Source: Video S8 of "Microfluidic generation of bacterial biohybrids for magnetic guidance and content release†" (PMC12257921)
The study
The authors use droplet microfluidics to make microscale alginate hydrogel beads ("biohybrids", mean diameter 128 µm in the characterised population). Each bead holds nickel-based magnetic microparticles and E. coli carrying a lac operon-based, IPTG-inducible GFP circuit. They test the sensing, magnetic movement and cargo handling of these beads. The alginate is crosslinked by calcium ions; EDTA is a calcium chelator.

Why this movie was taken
It belongs to the tests in a PMMA maze with channels about 1 mm wide and high, used as a mimic of small veins, through which beads are steered with a hand-held magnet. Here a group of biohybrids sits in the destination well at the end of the maze, and 110 mM EDTA is added. Single greyscale panel, apparently transmitted light (brightfield); no fluorescence is displayed, so GFP is not reported. The white bar at top left is the scale bar, 200 µm. No clock is printed, and the frame interval and the exact moment of EDTA addition are not stated.

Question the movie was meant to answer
How do the biohybrids and their contents respond, if at all, to EDTA in the destination well?

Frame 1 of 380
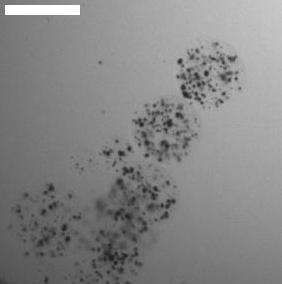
Each biohybrid is a bead of calcium-crosslinked alginate that holds E. coli and nickel-based microparticles in one porous mesh. Calcium bridges paired guluronate stretches of neighbouring chains. The resulting gel lets small molecules such as IPTG reach the bacteria, while cells and metal particles, far larger than the pores, stay trapped. The nickel lets a magnet pull the whole bead. EDTA binds calcium much more tightly than alginate does, so the experiment asks whether removing the crosslinks loosens the gel and frees its contents.

At this moment the gels still hold their cargo: the dark particles, probably mostly nickel grains and clumps, keep to rounded territories, and the two most separate beads show a faint, nearly complete rim. The rim is weak because hydrated alginate refracts light almost like water. These two beads measure about 180 µm across, above the reported 128 µm mean; they may be large beads or already swelling, since the time of EDTA addition is unknown. The other beads crowd and overlap at different depths, so their edges are unclear. A few particles lie outside any obvious bead, which could be early loss or earlier debris. Single bacteria, 1–2 µm long, cannot be identified here.

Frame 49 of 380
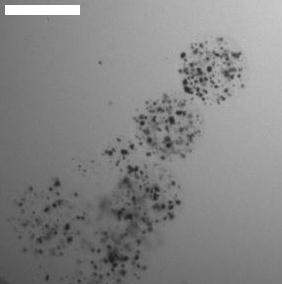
The beads are already swelling while still behaving as elastic solids, so some calcium bridges have probably gone but too few for the gel to flow. In the end bead of the row, particles move about 2% farther apart, equally in every direction and with their pattern intact, as expected if water enters a continuous mesh throughout. The middle bead spreads by about 2-3% and the isolated bead beside the crowded group by about 5%, less evenly. Such uniform growth is hard to produce by rolling, which shifts particles at different depths by different amounts.

The whole group also drifts by about 9-13 µm. The isolated bead turns about five degrees and the end bead two to three. Some particles in the middle bead shift relative to one another, which rolling or local softening could cause.

A loose speck travels the same way, two to three times as far, which suggests fluid flow, perhaps from adding liquid, with the larger beads slowed by the floor or by contact. A magnet pulling on the nickel cannot be excluded. Another speck stays put, so the camera field is not simply sliding. No cargo is clearly released.

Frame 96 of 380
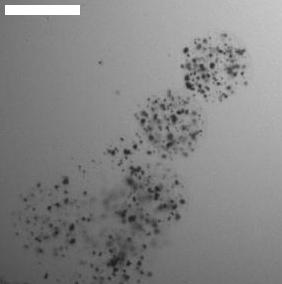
The gels keep swelling at the pace of the last interval, so calcium loss is probably steady, yet each mesh still grips its cargo. The end bead moves about 12 µm and turns about two degrees clockwise, and its particles spread another 2% or so in every direction. The isolated bead turns about five degrees the same way and expands by about 5-6%, the most of the separate beads; its particles also shift unevenly, so it is not turning as one rigid body. The middle bead gains about 2%, and its particles again shift unevenly, as rolling in depth would produce. The isolated bead may have looser crosslinking or better access to EDTA.

The shared turning supports flow: the loose speck travels about 34 µm on the side where the beads' edges are carried forward, as expected if liquid shears past that flank. Particles in the lowest crowded bead move the other way along the row, probably because that bead is rolling or being pushed by swelling neighbours.

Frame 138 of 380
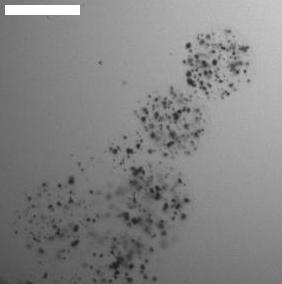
The gels continue to swell without a change of pace and still hold together as solids. The end bead spreads another 2% in all directions and is now about 7% wider than at the start, or a little over 20% larger in volume if depth has kept up. The middle bead gains about 3%, and the isolated bead about 4-5% while turning about three degrees clockwise.

This fits progressive calcium loss: with fewer bridges, counterions around alginate's charged carboxylates draw in water, and the looser mesh stretches before it fails. Swelling of calcium alginate in water is known to depend on how far calcium crosslinks the mesh (PMC13206145). Rolling adds uneven shifts in the middle and isolated beads, but cannot explain the end bead's even growth.

The row also spreads, the end bead moving away from the lowest crowded bead. Swollen neighbours could push one another apart, but flow evidently persists, since the loose speck drifts another 30 µm or so. The particles between the middle and crowded beads move together, so they are probably still held in gel rather than released.

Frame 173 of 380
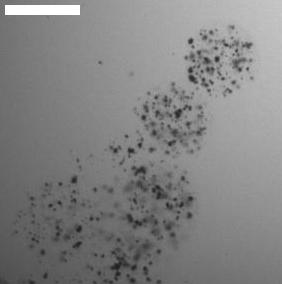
The gels keep swelling, slightly faster per frame than before, while enough of the network survives to hold the cargo. The isolated bead gains about 4% in every direction and the end bead about 2%, again evenly. The middle bead gains about 3% on average, but now clearly more across the row (about 4%) than along it (about 2%). Its neighbours on both sides may resist growth along the row, leaving it freer to expand sideways; shear or rolling could add to this. A softened bead sagging under its own weight could also look wider.

Partial loss of calcium bridges is the likely cause: an average gain near 3%, if equal in depth, means roughly 10% more volume, mostly water. Sodium added with the EDTA salt could contribute by displacing calcium. The crowded beads spread too, the fastest flank particles advancing 20-30 µm, through swelling, pushing or the continuing flow. No bead visibly sheds particles. This is weak evidence of trapping, since freed nickel is dense and would tend to settle on the floor rather than be carried away.

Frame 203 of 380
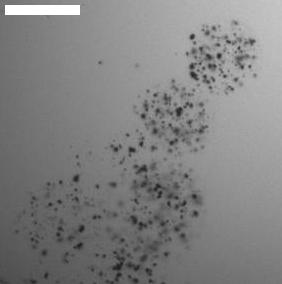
The gels go on swelling without visibly breaking up, and the pace rises a little: the end bead gains 2-2.5% over a shorter interval than the last. Its particles keep their pattern while spreading across and along the row alike, as expected if calcium loss loosens the mesh throughout rather than only at the surface. The isolated bead gains about 3-4%. The middle bead gains about 3% on average, nearly 5% across the row but under 2% along it, so its growth is increasingly one-sided, probably because swollen neighbours hold it from both ends. Centres of the end and middle beads separate by about 2%, consistent with swollen neighbours pushing apart, although the loose speck still drifts about 27 µm in the flow.

In the crowded region, particles on the outer flank advance about 20-30 µm while a nearby cluster barely shifts. Neighbouring particles also pass one another and change focus, so overlapping beads are probably rolling or sliding. Local softening could contribute, but no clear release of cargo is visible.

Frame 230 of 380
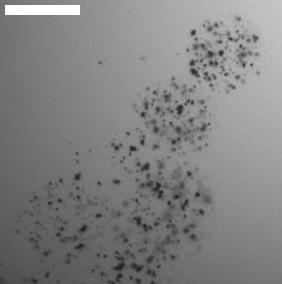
The gels take up more water while their networks still hold. The end bead spreads a little over 2%, much as in the last interval and with little change of pattern; the isolated bead gains about 3%. The middle bead grows 4-5% across the row and only about 1% along it. Calcium stripping probably continues, since each lost bridge lets the charged chains relax farther apart, while contact with its neighbours probably sets the direction in which the middle bead can expand.

The crowded bead deforms most. Particles on its outer lower flank advance about 25-30 µm, while a cluster near its upper middle barely moves, and a blurred flank particle outruns a sharper neighbour. The outer margin of the group advances with them and stays rounded. Rolling or sliding of overlapping gels could do this, but a soft gel shearing or spreading would look similar. Flow persists, carrying the loose speck about 25 µm, yet no stream of particles joins it.

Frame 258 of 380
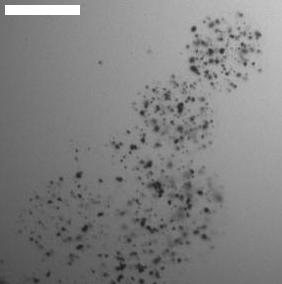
The end bead's gel is expanding faster than before. Its particles move about 3% farther apart in all directions, mostly in the same pattern, so water is probably still entering throughout a continuous mesh. Since the first frame it has widened by about 18%, or some 60% more volume if depth follows. Quickening fits progressive calcium loss: as bridges go, the charged chains face weaker elastic resistance. The middle bead widens about 5% across the row and hardly grows along it, while its lower particles slide sideways, so it is squeezed, shearing or turning as well as swelling. The isolated bead gains about 2-3%.

In the crowded group, the outer lower particles advance about 30-35 µm while the upper cluster stays nearly fixed. Blurred particles again outrun sharp ones, pointing to gels at different depths sliding past each other, though a softening gel could spread similarly. No bead visibly dissolves or sheds particles into the flow, which still carries the loose speck about 25 µm.

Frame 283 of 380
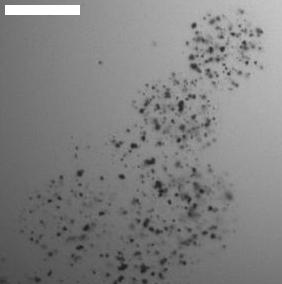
The end bead keeps swelling about as fast as in the last interval, but its growth is no longer even: its particles spread about 4% across the row and only 1-2% along it. Particles on the side facing the middle bead begin to slide sideways along the contact, as if two softened gels were pressing and flattening against each other. One bead riding over the other, or shear by the flow, could look similar. The middle bead has the same bias, about 5% across the row and 1% along it, with its lower particles sliding past its upper ones. The isolated bead gains about 2% on average, most of it lengthwise.

In the crowded group, a blurred set of particles moves outward about 25-30 µm, passing over sharp particles that mostly hold their places. Such movement at separate depths favours one swollen gel sliding or rolling over another, rather than one gel liquefying. The flow carries the loose speck about 24 µm, and no cargo streams after it. Enough calcium bridges, or chain entanglements, probably remain to hold most metal particles in the separate beads.

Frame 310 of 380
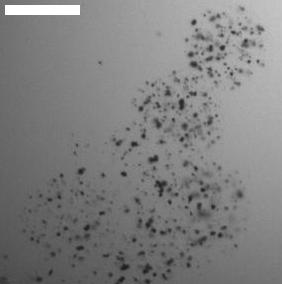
The gels keep softening as they swell, and the end and middle beads now deform together where they meet. The end bead's particles spread about 4-5% across the row but hardly 1% along it, and those nearest the middle bead slide farthest, so its earlier even pattern is being stretched. The middle bead likewise gains about 5% across the row and 1% along it. Contact between soft gels probably flattens them against each other; an intact stiff bead would be expected to keep its shape, so this supports a weaker network. Tilting or overriding cannot be excluded without depth. The isolated bead gains about 3% lengthwise and almost nothing across.

In the crowded group, a broad outer set of particles moves together by about 25 µm, the fastest about 35 µm, whereas some sharp inner ones barely move. Its rounded front suggests that one gel is leaving the pile by sliding or rolling, rather than loose particles scattering. The flow carries the loose speck another 29 µm, with no released metal particles visibly following.

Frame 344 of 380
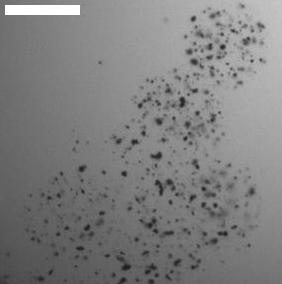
The end and middle beads spread sideways while their growth along the row has almost stopped. The end bead's particles move about 6% apart across the row and about 1% or less along it; the middle bead's figures are nearly 6% and under 2%. The overall pace is about the same as before, so there is no sign that EDTA is running out or that the gel has reached equilibrium. Two weakened gels pressed together would flatten in this way, though flow or a magnet pulling on the nickel might also stretch them. The isolated bead lengthens about 3% and does not clearly widen.

The crowded group spreads most. Its outer set of particles moves together by about 27 µm, the fastest by about 40 µm, while inner ones move far less, a gradient too steep for swelling alone. A dark clump there opens as one part moves about 10 µm from the other. That could be a soft gel stretching, or clumps at different depths simply ceasing to line up. The loose speck drifts about 40 µm in the flow, and no metal particles follow it.

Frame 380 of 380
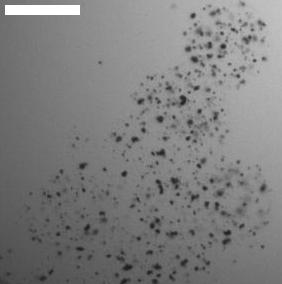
The end and middle beads finish the movie still spreading, so chelation has probably weakened the alginate greatly without visibly dissolving these beads. Both gain about 5% across the row and only 1-2% along it. Over the whole movie the end bead's particles have moved about a third farther apart on average, roughly 45% across the row but just over 20% along it. Its volume has about doubled if depth kept pace, less if the bead has sagged or flattened. The particle fields of the two beads now meet without a clear gap, so their gels press together or overlap in depth. The isolated bead gains about 2-3% lengthwise and does not clearly widen.

In the crowded group, the outer particles advance together by about 25 µm, the fastest about 40 µm, while nearby sharp ones move under 10 µm. Their outer margin is still rounded, as for a gel that has slid or rolled off the pile; behind it, particles lie too scattered to assign to beads, so local dissolution and settling remain possible. The flow still carries the loose speck, with no metal stream behind it. Whether bacteria escape, this movie cannot show.

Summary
Each biohybrid is a calcium-crosslinked alginate mesh that traps E. coli and nickel particles far larger than its pores. EDTA captures calcium, so charged alginate chains should relax apart, draw in water and eventually separate. Only frame numbers are available as times.

The beads swell from the first frames, while a slow flow drifts and turns them. The end bead grows evenly in all directions, about 7% by frame 138 and 18% by frame 258, with its linear rate roughly doubling from about 0.4 to 1% or more per ten frames. The isolated bead swells fastest at first, about 5% per interval, then slows. Growth then becomes directional: from about frame 138 in the middle bead and frame 258 in the end bead, particles spread mainly across the row. By frame 380 the end bead's particles are about 33% farther apart on average, 45% across the row and 22% along it.

The crowded group spreads most, its outer margin advancing about 250 µm, fastest after about frame 200. Part of it moves out as a rounded body; behind that, particles can no longer be assigned to beads.

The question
The movie answers it partly. The separate biohybrids swell, speed up and then deform against each other (frames 49, 138, 258 and 380), as expected if EDTA removes calcium crosslinks and weakens the gel. They do not visibly dissolve. The authors describe dissolution with release of metal particles and bacteria; the scattered particles in the crowded group could be that, but soft gels sliding, rolling and flattening would look similar. No metal stream joins the flow, which is weak evidence against release because nickel would tend to sink. Bacteria cannot be resolved.

At frame 1 the separate beads are already about 175 µm across, whereas roundish beads in the authors' maze-entrance clip measure about 95–130 µm. They may therefore have been swelling before recording began. Without the time of EDTA addition or an untreated control, EDTA as the cause is likely but not shown.

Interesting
1. The end bead's swelling is even throughout its visible interior and speeds up until about frame 258, rather than eroding from the surface. EDTA may penetrate faster than the network fails, and each lost bridge may make the rest easier to stretch. Confidence is high for the expansion, moderate for the cause. Track particles in three dimensions across EDTA doses, with buffer and sodium-matched controls.

2. The end and middle beads later stop growing along the row and spread across it, with particles sliding along the face where they meet. Softened gels may be flattening against each other. Confidence is high for the direction, low for the cause, since tilting, flow or a magnet could contribute. Compare isolated and touching beads from one batch in still EDTA, with fluorescent alginate to mark boundaries.

3. In the crowded group, a set of particles that starts blurred moves outward behind a rounded front, and several become sharper by frame 380 while the stationary speck stays sharp. A stacked gel may be sliding down toward the floor, or softened gels may be sagging, which would make volume estimates from width too high. Confidence is low. Side-view or confocal imaging would measure bead height.

